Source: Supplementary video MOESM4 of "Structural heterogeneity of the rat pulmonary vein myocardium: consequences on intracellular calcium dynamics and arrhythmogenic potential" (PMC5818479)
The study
The authors isolate cardiomyocytes from the pulmonary vein, left atrium and left ventricle of adult male Wistar rats. They examine the tubular membrane network, the positions of Cav1.2 calcium channels and RyR2 calcium release channels, and calcium signals in these cells.

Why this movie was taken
Line scans follow calcium along only one line, so fast two-dimensional confocal imaging was used to view a whole plane of the cell. One isolated, living pulmonary vein cardiomyocyte is loaded with the calcium indicator Fluo-4 AM (brighter when calcium rises), kept in Tyrode's solution at 32 °C and field-stimulated with 2 ms pulses at 1 Hz. Single panel, central plane of the cell; fluorescence is shown in pseudocolour, apparently dark blue/purple for low and red for high (no colour key given). Acquired at 270 to 550 frames per second, exact rate for this cell not given; playback slowed 20 times. Original pixel size 310 nm. No clock, scale bar or stimulus mark is visible in the frames supplied.

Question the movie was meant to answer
After electrical stimulation, where and when does calcium rise across the plane of this cell?

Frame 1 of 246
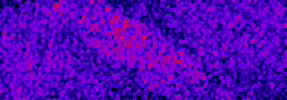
A pulmonary vein cardiomyocyte is a heart muscle cell from the sleeve of myocardium around the vein, and here it appears to be between beats, with cytosolic calcium low. Fluo-4 is dim and grainy across the plane, with no organised bright front, edge or transverse stripes. The isolated bright pixels are most likely photon noise at this frame rate, so I would not call them calcium sparks from one frame.

In cardiac muscle generally, depolarisation opens Cav1.2 channels in the surface membrane and tubules, and the small calcium entry triggers RyR2 to release much more from the sarcoplasmic reticulum. SERCA and sodium-calcium exchange then clear it. Where tubules carry Cav1.2 deep inside, release starts almost everywhere together; where they are sparse, it starts beneath the surface and spreads inward from one RyR2 cluster to the next. The coming stimulus tests which pattern this cell follows.

The cell itself is the oblique, elongated band that is modestly brighter than the bath around it, which is what Fluo-4 at resting calcium should look like. Its brightness is uneven, but without ratio correction a brighter stretch could reflect dye or thickness as easily as calcium, and no nucleus can be picked out in a single frame this noisy.

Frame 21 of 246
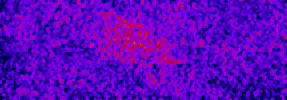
The cell still appears to be at rest, with no organised calcium release in this interval. Fluo-4 stays low across the plane, and no edge lights up, no front advances and no whole-cell rise develops. If each movie frame is one acquired frame, about 37 to 74 ms has passed. A triggered cardiac calcium transient generally rises within tens of milliseconds, so the stimulus has probably not arrived yet. Until then, most RyR2 channels should be closed, with SERCA keeping calcium in the sarcoplasmic reticulum.

The cell stays modestly brighter than the bath throughout, as expected of resting Fluo-4. Its upper-to-middle stretch brightens for about six frames around frames 9 to 14 and then returns to its earlier level. A small local release there cannot be excluded, but the change covers a broad stretch, has no point of origin and does not spread, so I would not call it a spark.

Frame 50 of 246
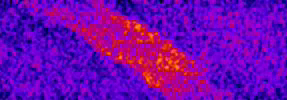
The stimulus has very probably arrived, because the cell is now releasing calcium, mainly beneath its surface. Fluo-4 stays near rest until the mid-30s. The rise becomes sustained along most of both flanks between about frames 39 and 45, and by frame 50 both long edges carry bright patches. The core is only starting: its lower half leaves rest near frame 45, the middle near frame 50, and the upper core has hardly moved. Frames 39 to 50 span roughly 20 to 41 ms if each movie frame is one acquired frame.

Near-simultaneous activation of opposite edges fits an action potential opening surface Cav1.2 channels and triggering nearby RyR2 clusters; a spontaneous wave would usually sweep from one site. The lagging core suggests few working tubular triggers there, though a nucleus could contribute to the mid-cell lag. The patches suggest uneven coupling along the membrane. One in the lower half reaches inward from an edge, either by spreading release or from a local internal tubule.

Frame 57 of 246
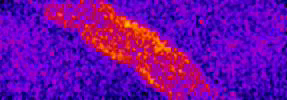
The cell's subsurface release sites have now recruited into almost continuous bands along both flanks, while calcium in the core is only beginning to catch up. At frame 50 the Fluo-4 rise was patchy. By frames 55 to 57 it lines most of each edge, about 9 to 26 ms later if each movie frame is one acquired frame. The gaps filled piecemeal, without a front running along the cell, so RyR2 clusters under the membrane probably fired with variable delays after Cav1.2 opened.

The core brightens unevenly and stays below the edges, which fits calcium moving inward by diffusion, perhaps with some RyR2 relay; the two cannot be separated here. The patch that reached inward early dips only slightly and stays at more than twice its resting level. The whole cell shows a dip of this kind within a regular flicker of about one cycle per twelve frames that was already present at rest, so the dip does not show that release there has ended.

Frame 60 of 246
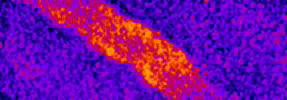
The cell's calcium rise is now reaching the interior more strongly, most clearly in the lower half. There, scattered Fluo-4 spots between the flanks multiply and merge until that segment is bright across nearly its full width. This takes three frames, roughly 5 to 11 ms if each movie frame is one acquired frame. The core climbs faster here than its average rate at this stage, and the cell's regular flicker is on its upswing, so part of the jump is probably not new release. The underlying rise is still real and could be calcium arriving from the flanks, relay from one RyR2 cluster to the next, or local tubules carrying Cav1.2. The scattered look of the spots cannot decide between them, because pixel noise breaks up a smooth rise in the same way.

The flanks still lead, and they are recruiting too: the upper one extends further toward the lower end, and a patch strengthens near the upper end. Parts of the mid-cell core and the cell's lower end still lag, so release remains uneven. The lower end could also be partly out of the focal plane.

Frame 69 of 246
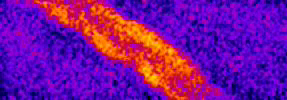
The cell is still loading calcium beneath its surface faster than the calcium evens out inward. Over about 16 to 33 ms, if each movie frame is one acquired frame, Fluo-4 strengthens into nearly continuous bands along both flanks. The bands also widen inward, so the strongly raised zone deepens from both sides, while a dimmer strip remains through the mid and upper cell. Subsurface RyR2 release, driven by Cav1.2 entry, is therefore probably still outpacing diffusion and SERCA uptake there. In rat atrial cells, buffering, mitochondria and SERCA between the edge and centre are thought to hold back inward spread (PMC8063103).

The lower half keeps the interior brightness it gained by frame 60 and adds to it, so its core leads the upper core. Local tubules or better RyR2 relay remain plausible there. A patch on the lower flank stays among the brightest sites throughout, perhaps a strongly coupled cluster group. Both cell ends also catch up somewhat.

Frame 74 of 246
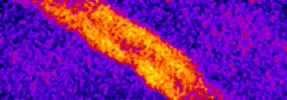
Calcium is now reaching the core, while the subsurface sites keep loading. Over about 9 to 19 ms, if each movie frame is one acquired frame, Fluo-4 climbs along both flanks and the dim strip between them narrows and breaks up. The upper core brightens in patches but still lags its flanks, and a mid-cell island and part of the lower end also remain behind.

The rise builds over successive frames, and the bright bands, including the lower-flank patch, broaden inward. This fits calcium spreading from the edges, by diffusion with or without RyR2 relay; the broadening alone does not separate the two. Net calcium delivery still exceeds removal by SERCA and sodium-calcium exchange, so the cell has not clearly peaked.

The mid-cell island and the upper axis are the slowest parts so far. They may lack effective release sites, and the island could also be a nucleus, where calcium arrives mainly by diffusion through pores. Contraction cannot be judged, because both cell ends reach the frame border.

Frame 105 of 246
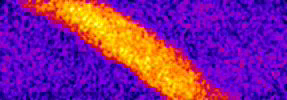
Calcium has now filled the core, and the early edge-to-centre gradient has reversed. The dim strip still visible at frame 79 has mostly filled by frame 84, roughly 9 to 19 ms later if each movie frame is one acquired frame, and by frame 89 the mid-cell island is hard to see, though on average it stays about a tenth below its surroundings. The core overtakes the flanks near frame 80 and the whole cell peaks near frame 97. The flanks mostly hold a plateau meanwhile, so the reversal comes from the core rising past them and does not show that calcium is cleared faster at the surface. Thinner edges in the optical section could account for the difference.

Half-rise moves inward steadily from both flanks, taking about 21 frames (38 to 78 ms) to cover roughly 5 µm, or about 65 to 135 µm/s. This graded spread is a U-shaped pattern, which is typical of cardiac cells with few internal tubules (PMC7164608). Diffusion and RyR2 relay could both carry it. The island's late, low filling fits weak local release or a nucleus; slow decay there would favour the nucleus.

The lower flank's notch smooths and the upper end changes outline, possibly early contraction.

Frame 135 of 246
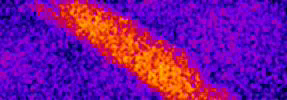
The cell is now clearing calcium, and removal outweighs any remaining RyR2 release across the whole plane. Fluo-4 falls only modestly between frames 105 and 115, then more clearly by frames 125 to 135. It is still more than half-way above rest after about 55 to 111 ms, if each movie frame is one acquired frame. No region re-ignites, as expected if RyR2 has closed and the store is refilling.

The flanks stay dimmer than the axis, but in nearly the same proportion throughout, so on average surface and centre lose calcium in parallel. That gives no sign of preferential removal at the membrane. It fits SERCA, spread through the cell, doing most of the work; in rat ventricular cells sodium-calcium exchange is about ten times slower (PMC6373492). The upper flank falls earlier than the lower one, and the outline shifts slightly toward the lower flank, so small cell movement probably contributes.

The brighter spots along the axis shift from frame to frame, so I would not assign them to particular clearance sites. The mid-cell island falls more slowly than its surroundings: about a tenth below them near frame 105, it is level with them by frame 135. This mildly favours a nucleus.

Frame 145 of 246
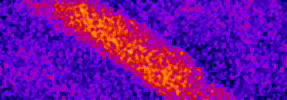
The cell is still clearing calcium, gradually and along its whole visible length, with no new release. Over about 18 to 37 ms, if each movie frame is one acquired frame, Fluo-4 slips from a broad bright core to a narrower, more broken axial band, still well above rest. Frame-to-frame flicker is nearly as large as each step, so only the overall fall is secure.

The decline is smooth because SERCA and sodium-calcium exchange must also draw down calcium held on buffers, including Fluo-4 itself, which slows the visible decay. The flanks stay lower than the axis, and the upper flank now has a wider dim margin than the lower one along the upper and middle cell. That could mean stronger removal on that side, or just a thinner or shifted edge in the optical plane.

The mid-cell, where the late-filling island lay, is now level with its neighbours or very slightly brighter. Since it peaked lower than they did, it has lost calcium more slowly, but the margin is too small to tell a nucleus from other slow regions.

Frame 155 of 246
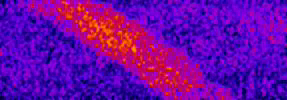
Calcium clearance continues along the whole cell, now with little more than a third of the transient left. Averaged over the flicker, Fluo-4 falls steadily in both the upper and lower halves, with the lower half only slightly ahead. The interval lasts roughly 18 to 37 ms if each movie frame is one acquired frame.

From frames 152 to 155 the lower half looks much dimmer, thinning to scattered bright spots while a broad stretch from the upper cell to mid-cell holds its signal. The two halves brighten and dim out of step in the regular twelve-frame flicker, which was present before the beat. Most of this contrast is therefore not faster SERCA or sodium-calcium exchange in the lower half, nor slower removal in the upper half. What remains is small, and local differences in uptake or thickness could produce it.

No site re-ignites, as expected if RyR2 remains closed, and the decay stays smooth because calcium must also leave buffers and Fluo-4.

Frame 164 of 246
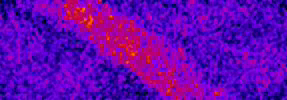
The cell keeps clearing calcium along its whole visible length, and Fluo-4 has moved closer to rest. By frames 163 to 164 the broad bright axis has broken into scattered spots, with the upper end holding the most signal. This takes about 16 to 33 ms if each movie frame is one acquired frame. The fall is consistent with SERCA refilling the sarcoplasmic reticulum and sodium-calcium exchange exporting calcium, while calcium leaving buffers and Fluo-4 prolongs the tail.

The lower half brightens again at frames 157 to 159, matching the upper cell, then dims. It does so without a spreading front or lasting focus and in time with the regular flicker, so I do not read it as renewed RyR2 release.

The margin along the upper flank stays dimmer than the lower one, as at frame 145. Persistence makes chance noise less likely, but removal and optical geometry remain indistinguishable.

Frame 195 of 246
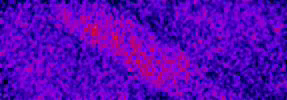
The cell is bringing calcium close to its resting level, and the late tail of the transient is now fading. Fluo-4 falls from a bright but broken axis, about a quarter of the transient's height, to a faint band only modestly above the bath by frame 195. This takes roughly 56 to 115 ms if each movie frame is one acquired frame. SERCA and sodium-calcium exchange probably still drive the fall, while calcium leaving buffers slows it.

The cell brightens along most of its length at frame 169, and the upper cell brightens again near frame 190. Both changes keep time with the regular flicker and have no starting site or front, so I would not call either renewed RyR2 release.

Averaged over the flicker, the mid-cell region that filled late during the rise now stays about a tenth brighter than the core around it. Having peaked lower, it is clearing more slowly. In rat ventricular cells the nucleus shows this combination of delayed rise and slower decay (PMC6373492), so the nucleus idea gains ground. Weak release with slow local removal would look similar.

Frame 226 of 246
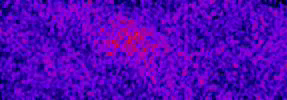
The cell has essentially finished clearing this beat's calcium. Over about 56 to 115 ms, if each movie frame is one acquired frame, Fluo-4 flickers between a faint band and near-bath levels, but averaged over the flicker it still slips down slightly and reaches its pre-stimulus level by about frames 215 to 220. Any net removal by SERCA and sodium-calcium exchange is then very small. At 1 Hz, the next stimulus should fall after the movie ends, so no new release is expected and none appears.

One compact mid-cell patch is the exception. Roughly 8 by 5 µm, it stays clearly brighter than the surrounding core throughout, and a little above its own resting level. It overlaps the island that filled late during the rise. Late filling, a lower peak and slow decay in one body of this size point to a nucleus more than before. Slower local removal or greater thickness remains possible, though thickness alone would not explain the late filling. A local RyR2 release is unlikely, because the patch persists without spreading.

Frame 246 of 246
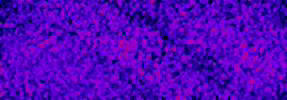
The cell ends the movie essentially back at rest, with RyR2 release over and calcium removal complete within the noise. Over about 36 to 74 ms, if each movie frame is one acquired frame, Fluo-4 stays a faint, flickering band, and by frame 246 little separates the cell from the bath. That last drop takes only three frames, so I read it as flicker rather than a burst of clearance.

The compact mid-cell patch persists, rising and fading with the flicker but staying above the surrounding core on average. It does not spread, which argues against a new RyR2 release. A nucleus is the simplest reading of a place that fills late and empties slowly, though it is not labelled here.

Across the beat, calcium rose first beneath both flanks, spread inward to fill the core tens of milliseconds later, then fell gradually and nearly in parallel at edge and centre. This fits surface Cav1.2 triggering with few effective internal triggers, and inward spread by diffusion probably aided by RyR2 relay. Tubules and channels are not labelled here, so their layout remains an inference.

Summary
In this pulmonary vein cardiomyocyte, depolarisation is thought to open Cav1.2, and the calcium that enters triggers RyR2 to release more from the sarcoplasmic reticulum. SERCA and sodium-calcium exchange then remove it. Times below assume one acquired frame per movie frame, or 1.8 to 3.7 ms each.

The cell rested until the mid-30s. Fluo-4 rose steadily along both flanks from about frames 39 to 45, in patches that joined into bands by frames 55 to 57. The core left rest later and filled gradually from both sides: half-rise came near frame 54 at the edge and frame 74 at the centre, a lag of about 38 to 78 ms over roughly 5 µm. Diffusion, probably helped by RyR2 relay, carried the signal inward.

The core overtook the flanks near frame 80, and the cell peaked near frame 97. Edge and centre then fell nearly in parallel, to half by about frame 144 and to rest by about frames 215 to 220. One beat was seen, without clear renewed release. A regular flicker of about twelve frames, present before the beat, accounts for several brief brightenings. The outline shifted slightly, but contraction was not established.

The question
Calcium rises first beneath the surface along both flanks, in patches that join, and later in the core. The movie answers "where" clearly for this plane: the flanks lead at frames 40 to 57, the raised zone deepens at frames 60 to 79, and the core is full by frames 84 to 89.

It answers "when" only partly. The order is secure, but no stimulus mark or exact frame rate allows a latency from the pulse or precise delays. The U-shaped pattern fits few effective internal triggers, but tubules, Cav1.2 and RyR2 are unlabelled, so the mechanism is not shown. This is one cell and one beat. In another pulmonary vein cell from the same study, described as I-shaped, edge and centre rise together, so this pattern does not hold for all such cells.

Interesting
1. Subsurface release starts in patches, and a lower-flank patch stays among the brightest through frames 60 to 74. Some Cav1.2–RyR2 sites may be better coupled. The patchiness is fairly certain, the cause is not. Repeated beats, followed by labelling of both channels in the same cell, would show whether the sites are fixed.

2. The axis becomes brighter than the flanks from about frame 80, because the core keeps rising while the flanks level off. The two then decline in nearly constant proportion, so the movie gives no evidence that sodium-calcium exchange clears the surface first. Thinner edges in the optical plane may explain the difference. A volume dye, with contraction inhibited, would show whether the centre truly reaches higher calcium.

3. A compact mid-cell region of about 8 by 5 µm fills late, peaks about a tenth below its surroundings, and stays brighter than them from about frame 157 to the end. It is probably a nucleus, which in rat ventricular cells shows a delayed rise and slow decay (PMC6373492). Confidence is moderate, because the upper core fills just as late and weak release with slow removal could look similar. A nuclear dye would settle it.

